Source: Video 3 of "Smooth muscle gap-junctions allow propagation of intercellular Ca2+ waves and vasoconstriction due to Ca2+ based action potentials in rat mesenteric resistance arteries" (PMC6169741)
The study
The authors mount isolated artery segments about 3 mm long from Wistar rats, stimulate one end and record calcium and force at both ends, to examine how signals in smooth muscle relate to contraction along the vessel.

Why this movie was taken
It is part of the basic description of local stimulation. The artery is loaded with the calcium indicator fluo-4 (greyscale, brighter when calcium rises) and imaged by Nipkow disc confocal microscopy at 23 °C. A 10 s pulse of 60 mM KCl, which depolarises the cells, is ejected from a delivery tip beside the downstream end (T1). Bath solution flows continuously; the printed arrow shows flow from right to left, so upstream (T2) is to the right. Single panel. No clock or scale bar is visible in the first and last frames; acquisition was at 33–70 frames per second, but playback speed is not stated.

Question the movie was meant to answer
Does calcium change along the artery during and after the local KCl pulse, where, and when?

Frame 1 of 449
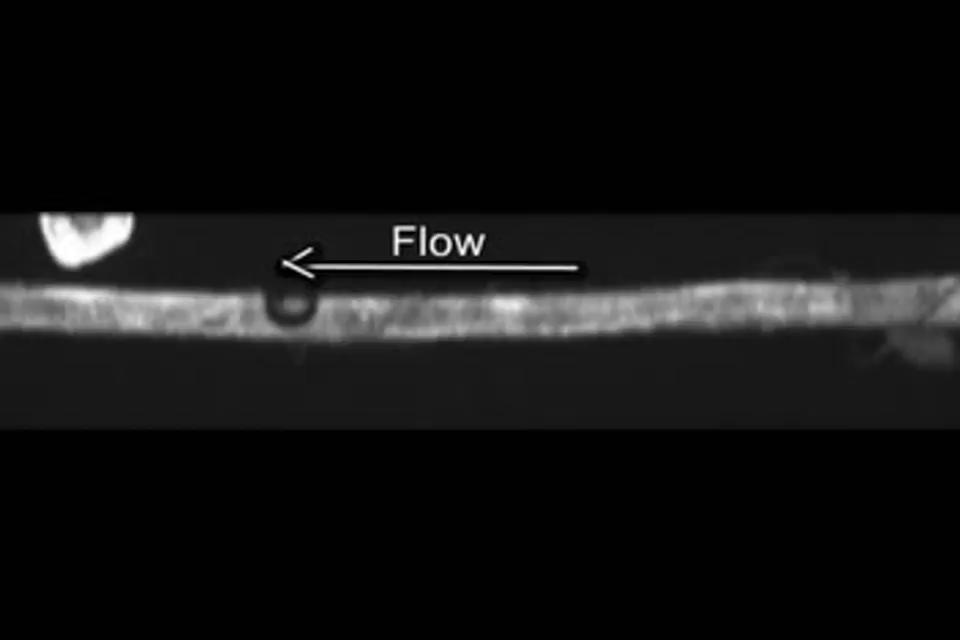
This is a small mesenteric resistance artery, a tube of smooth muscle cells wrapped around the circumference and lined by endothelium. In such arteries, raised external potassium depolarises the muscle and opens L-type calcium channels. Calcium then binds calmodulin and activates myosin light chain kinase, so the cells shorten and the vessel narrows. Gap junctions join neighbouring muscle cells and, in many small arteries, muscle to endothelium, so depolarisation could spread beyond the cells that KCl reaches. Perivascular nerves, if they survive dissection, could also be excited by KCl and release transmitter.

The experiment depolarises the downstream end, T1, beside the delivery tip, while bath flow should carry KCl away from T2. A calcium rise upstream would therefore suggest that a signal travels through the wall, provided the KCl stays downstream.

For now the artery looks unstimulated. Fluo-4 glows at a moderate, patchy level along the whole segment, and the wall at the tip is no brighter overall than distant stretches. Faint crosswise bands near the tip fit circumferential muscle cells. The brighter patches, including the wall edge facing the tip, may reflect uneven dye loading or wall thickness as much as higher calcium, so one frame cannot establish resting calcium, or prove that the pulse has not begun.

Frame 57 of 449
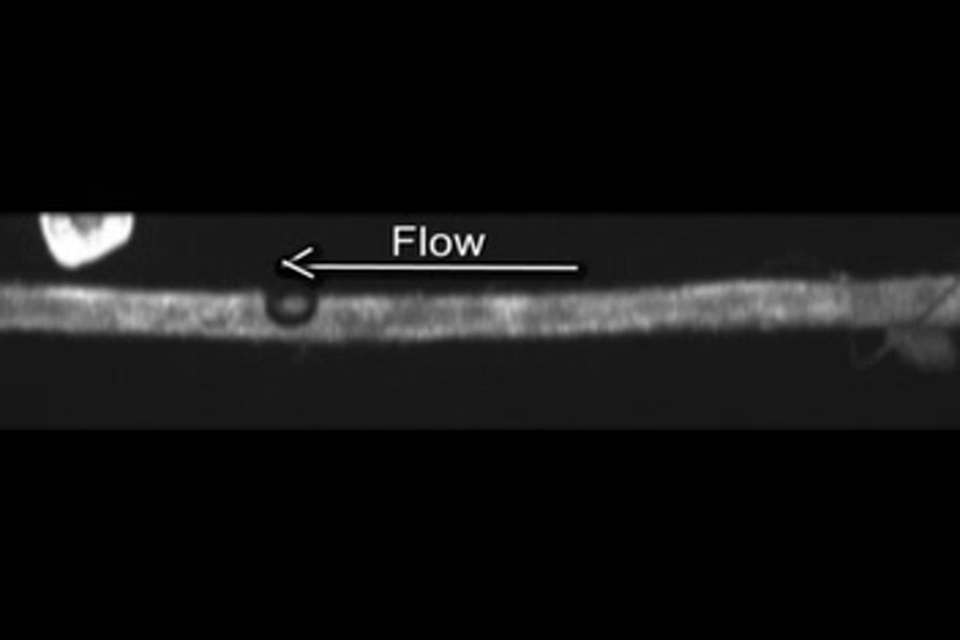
The artery is still at rest: no calcium rise has begun at T1 or further upstream, and the wall keeps its width and position, so the muscle is not visibly shortening. Fluo-4 holds the same pattern throughout the interval, with the bright edge facing the delivery tip and the brighter patches upstream staying where they were. That persistence favours uneven dye loading or wall thickness over passing calcium signals as the source of the patchiness, although steady differences in calcium between cells remain possible. The whole wall also dims by about a tenth, equally near the tip and far upstream, while the tip itself does not; this is more likely dye bleaching than a fall in calcium.

Because 60 mM KCl should strongly depolarise muscle and open L-type channels soon after reaching it, the KCl has probably not yet arrived. No band of cells clearly flashes on its own, so any spontaneous calcium waves are too small, brief or blurred together to resolve here. This quiet but slowly fading stretch serves as the baseline against which a later rise at either end can be judged.

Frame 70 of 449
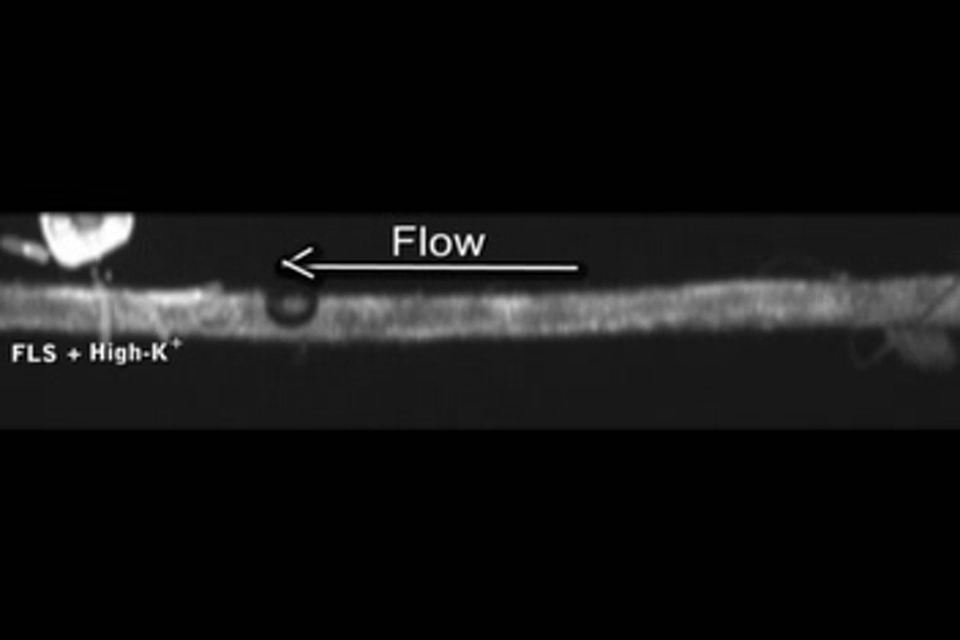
The high-K⁺ pulse has just reached the artery wall at T1, but the muscle has not clearly responded yet. The label "FLS + High-K⁺" appears shortly before bright streaks leave the tip and cross the vessel. FLS probably means fluorescent latex spheres, so this looks like the bead version, Movie 2, rather than Movie 3.

The streaks are most likely beads blurred by fast movement, and they show where the ejected solution goes. Some run straight across the artery and others appear downstream, but curved traces also lie over the wall a short way upstream of the tip. Those nearby muscle cells may therefore meet KCl directly, so a calcium rise there would not by itself prove conduction through gap junctions.

The wall edge just upstream of the tip is brighter, but passing beads could explain this as well as early L-type calcium entry. Further upstream, fluo-4 keeps its resting pattern, and the vessel has not narrowed.

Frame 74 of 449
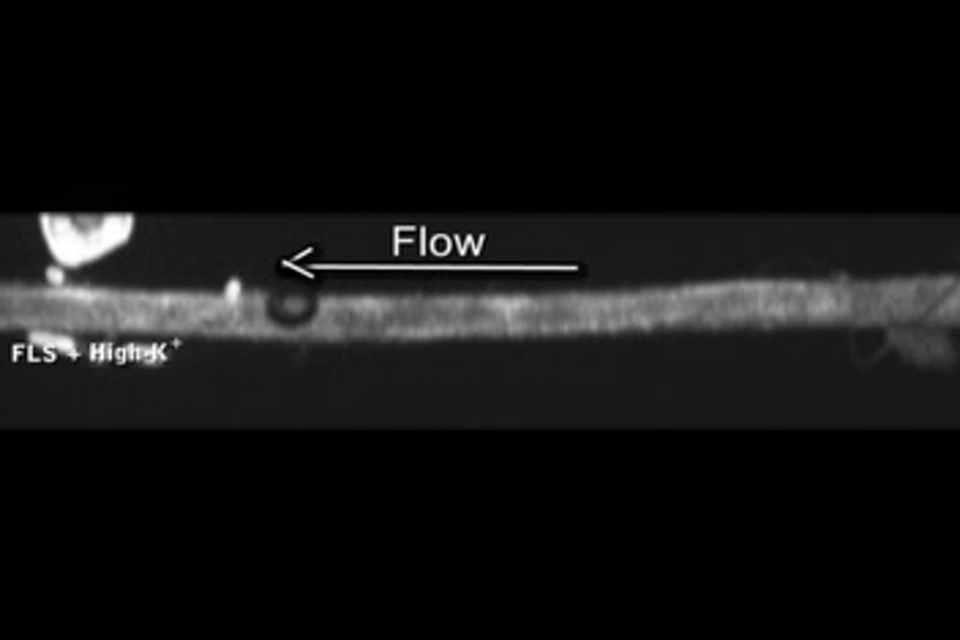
The muscle at T1 has now been exposed to the jet but still shows no clear calcium rise, and the vessel has not convincingly narrowed. The bright wall edge just upstream of the tip, which I left open as possible early L-type entry, faded as the beads moved on, so it was bead light rather than calcium.

The beads also show which muscle cells KCl could reach. Fast streaks cross the wall opposite the tip and curve upstream, then give way to slower, compact beads. The jet may be easing, or few beads may be emerging at this moment. One bead lingers against the wall about three vessel widths upstream, probably where jet outflow meets the opposing bath flow. Cells at least that far along could be directly depolarised, so only a response well beyond this point would argue for conduction through the wall. There, fluo-4 keeps its resting pattern.

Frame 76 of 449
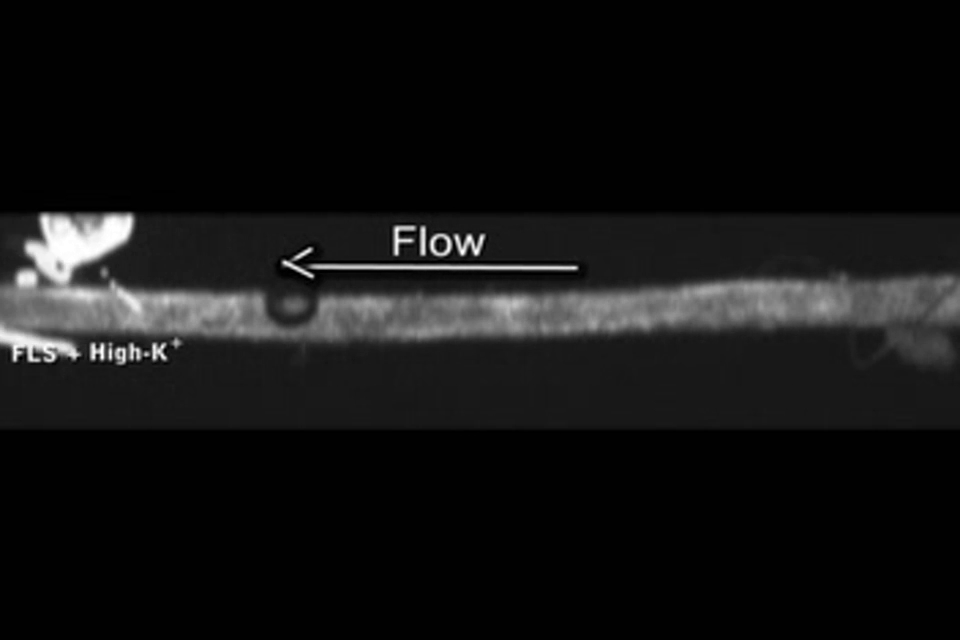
The muscle at T1 still shows no clear calcium rise or narrowing, although solution from the tip is passing over it. Fluo-4 in the wall facing the tip keeps its earlier pattern, and wall further upstream is equally steady. With only two frames elapsed and an unknown time scale, this does not count against depolarisation. K⁺ probably still has to build up at the muscle, by mixing with the bath and diffusing through the adventitia, before enough L-type channels open to shift the dye.

The beads now favour downstream delivery. The one beside the tip drifts downstream step by step, and long streaks on the far side of the vessel lie mostly downstream. A fresh streak still crosses the wall about one vessel width upstream, so cells there remain exposed. The bead I described as lingering about three widths upstream vanished within one frame, so exposure that far out may be brief or intermittent.

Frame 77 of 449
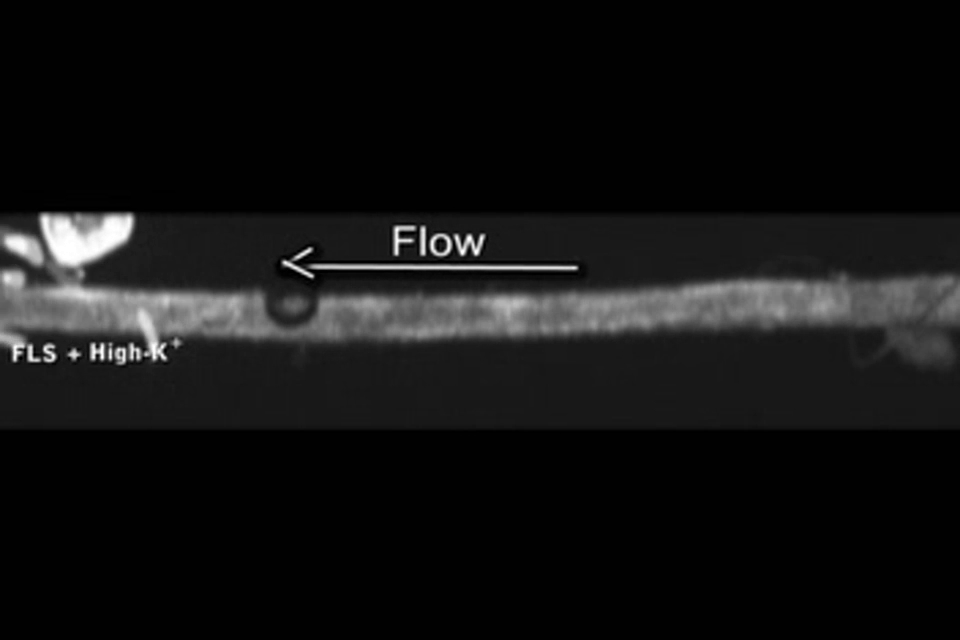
The muscle at T1 has not visibly responded over this single frame. Fluo-4 in the wall facing the tip keeps its pattern, the vessel keeps its width, and the upstream wall is unchanged. Calcium entry has therefore either not started or is still too small to see, and one frame is too short to separate slow K⁺ build-up around the muscle from a delay in the cells' own response.

The beads still show solution dividing around the tip. Those beside it and on the far side of the artery shift downstream with the bath flow, as expected if most KCl is swept away from T2. However, a streak just upstream of the tip now lies over the far half of the wall, where the previous one lay at the near edge. If this is the same bead, the jet crosses the vessel and drifts slightly upstream, so muscle around much of the circumference there is probably exposed directly.

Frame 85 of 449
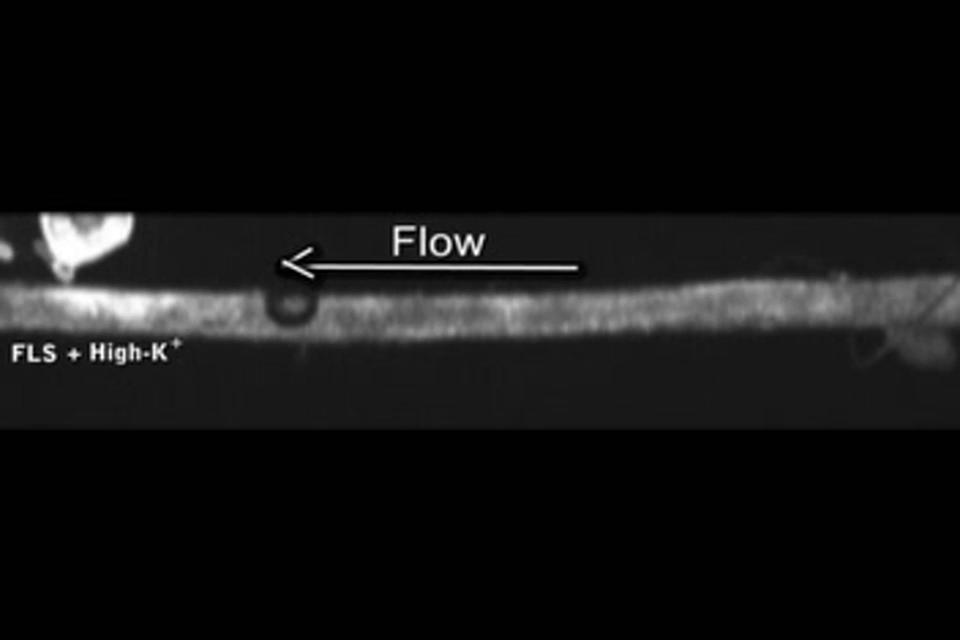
The smooth muscle at T1 has begun its calcium response, and the vessel has not yet clearly narrowed. Fluo-4 first brightens as short crosswise fingers in the wall facing the tip, consistent with individual circumferential muscle cells. These fingers strengthen and merge over several frames. The sharper step in the last frame should not be read as a sudden event in the cells, because the movie's encoding seems to update brightness in steps. Unlike the passing beads, this signal stays in the wall and builds, so it is most likely calcium, probably entering through L-type channels as K⁺ depolarises the cells. Release from internal stores or nerve transmitter could add to it.

The rise is strongest on the tip-facing side and reaches about two vessel widths upstream, while the far side brightens less. The wall downstream of the tip stays near rest, although many beads drift that way, so bead drift alone does not predict which cells respond. The active zone lies within reach of the earlier jet streaks, so direct KCl exposure can explain it. Beyond it, fluo-4 is unchanged, with no sign yet of conduction toward T2.

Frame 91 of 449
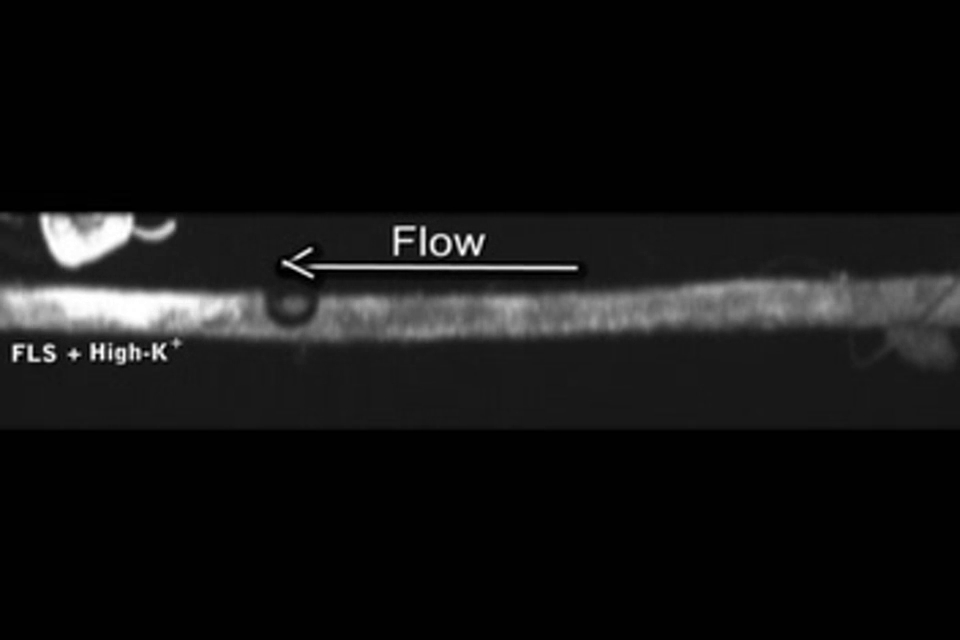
The calcium rise at T1 is recruiting more muscle in three directions. Fluo-4 brightening spreads from the tip-facing wall toward the far side as crosswise fingers that lengthen and merge, leaving the far edge dimmer. This fits circumferential muscle cells joining in or brightening along their length, probably as K⁺ builds up around the vessel and keeps L-type channels open. The brightest wall is now near the top of the display range, so its peak cannot be judged.

Upstream, the active zone has grown from about two to just over three vessel widths, with patchy bands at its leading end suggesting that cells there respond unevenly. Downstream muscle, near rest before, now brightens more weakly, mostly along the tip-facing edge.

The upstream front is at or slightly beyond where I saw a bead linger, and a fresh bead curves to the tip's upstream side. Spreading KCl remains a sufficient explanation, though short-range electrical coupling could contribute. Muscle beyond the front stays at baseline, and clear narrowing has not begun.

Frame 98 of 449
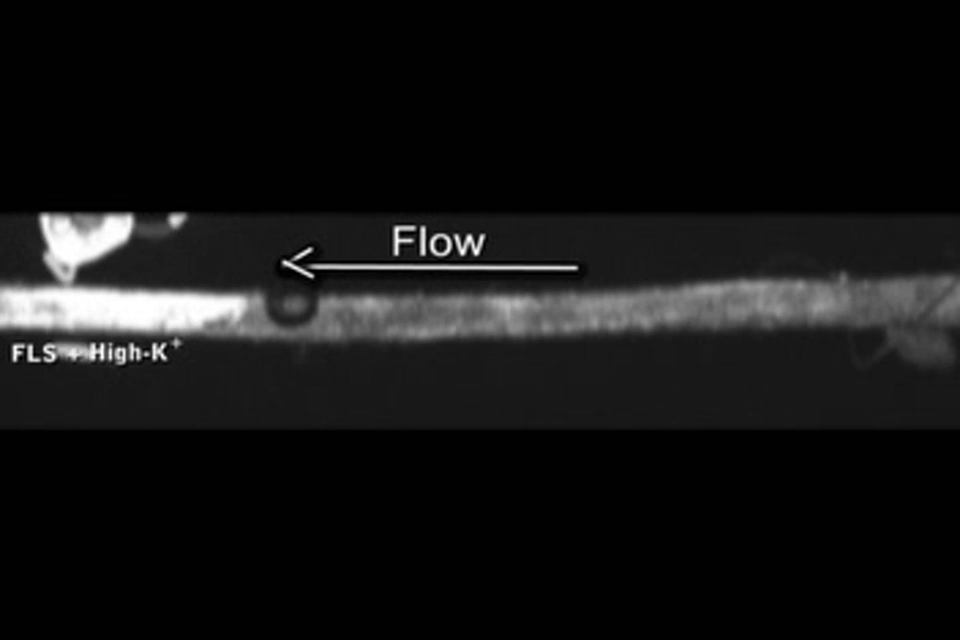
The muscle at T1 is filling in its calcium response more than extending it upstream. Fluo-4 brightens across the dim far half of the wall and in downstream muscle. This fits lagging cells reaching the voltage range where L-type channels open as K⁺ builds up around the vessel. Beads still leaving the tip and crossing to the far side show that delivery continues. Much of the zone now saturates the display, hiding further rise; one mid-wall patch near the tip stays dimmer.

On the tip-facing side the upstream front creeps only slightly, to about three and a half vessel widths, while on the far side active muscle gains about one width yet still trails. The patchy bands have merged into a sharp, slanted edge. Bath flow holding back KCl, combined with steep channel activation, could produce this. Beyond it, fluo-4 remains at rest, so no calcium wave is propagating toward T2, although weaker depolarisation could still spread unseen. Clear narrowing is still absent.

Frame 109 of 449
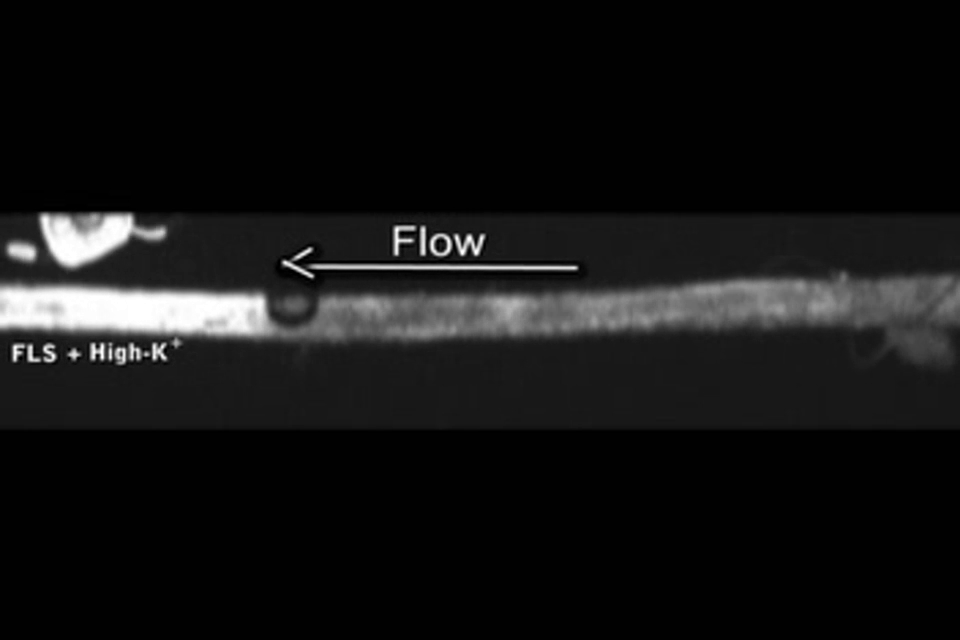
The calcium response goes on recruiting muscle upstream, but slowly on the tip-facing side. Fluo-4 brightening has advanced there by roughly half a vessel width, to almost four widths from the tip. Muscle on the far side at the leading edge brightens in patches, gains about one width and nearly catches up, making the front less slanted.

The slow creep of the leading edge could come from K⁺ spreading against bath flow, or from depolarisation fading as it passes through gap junctions. The front now lies more than half a width beyond the lingering bead, but K⁺ diffuses far faster than beads, so this does not establish conduction. Beads still reach the wall and leave on both sides of the tip, so delivery continues.

Wall further upstream remains at rest. Much of T1 is saturated, yet its width is unchanged and the wall has barely begun to move: calcium has risen well before any visible mechanical response.

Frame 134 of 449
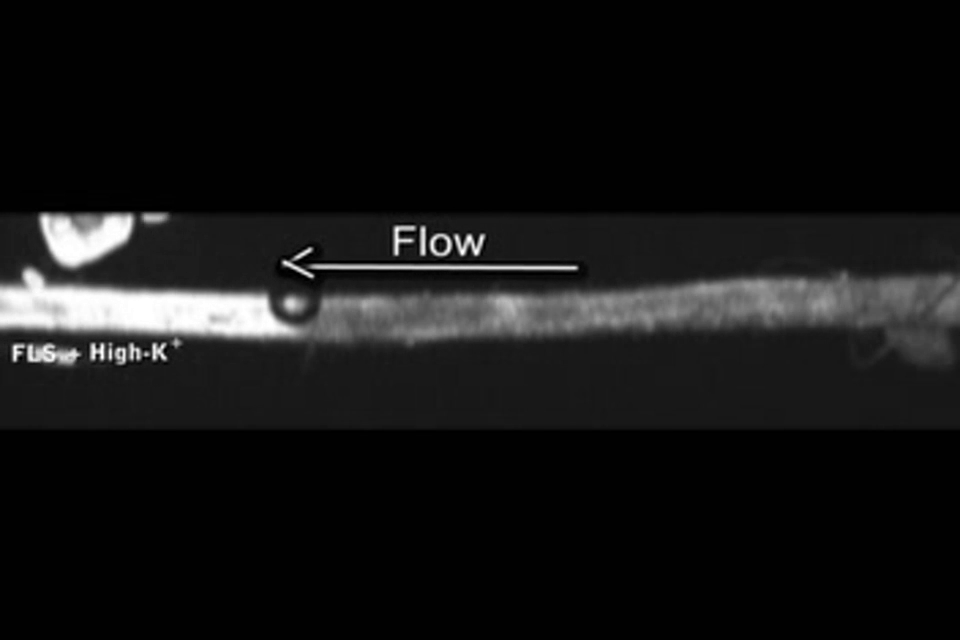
The muscle at T1 holds its calcium rise and now shows the first sign of contracting: the fibre attached near the front, and the resting wall just beyond it, begin to slide toward T2. The slide starts about 30 frames after the first fluo-4 rise and reaches roughly 0.15 of a vessel width, so force seems to follow calcium with a delay. T1 itself keeps its width, perhaps because the mount holds the wall.

Saturation hides any further rise or modest decline there, but the persistent brightness fits continued L-type calcium entry while K⁺ keeps the cells depolarised. Beads still cross the wall in bursts, so delivery continues.

Fluo-4 brightening creeps upstream by about half a vessel width, mainly along the far side, to a little over four widths from the tip. This exceeds the slide, so some new cells have joined. The front passes beneath a round body on the vessel, probably a bubble or droplet, whose centre brightens as if transmitting light from newly active muscle and which hides part of the near wall. Slow K⁺ spread against flow or decaying electrical conduction could both explain the creep. Muscle towards T2 shows no rise.

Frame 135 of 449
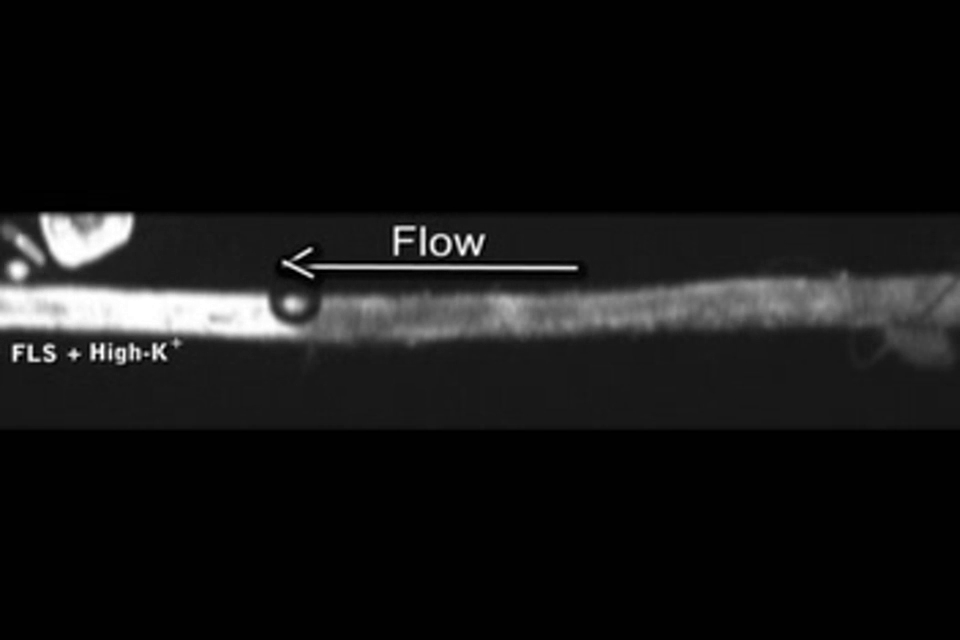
The muscle at T1 holds its calcium rise across this single frame, with no further recruitment upstream. The fluo-4 front stays beneath the round body, muscle beyond it towards T2 remains at rest, and the vessel keeps its width.

Most of the active wall is saturated, but a few dimmer mid-wall patches near the tip are not, so a fall in calcium could show there. They keep their shape and roughly their brightness, which fits sustained depolarisation and continued L-type entry. Those cells may respond less, or that stretch may carry less dye or be thinner in the optical section.

Only the beads clearly change. The one at the near wall is gone, and a compact bead, possibly the same one, sits slightly further downstream. A streak beside it lies along the tip's downstream side, and the streak beyond the far wall has cleared. Solution around the tip is therefore still moving, but one frame cannot show whether KCl delivery is easing.

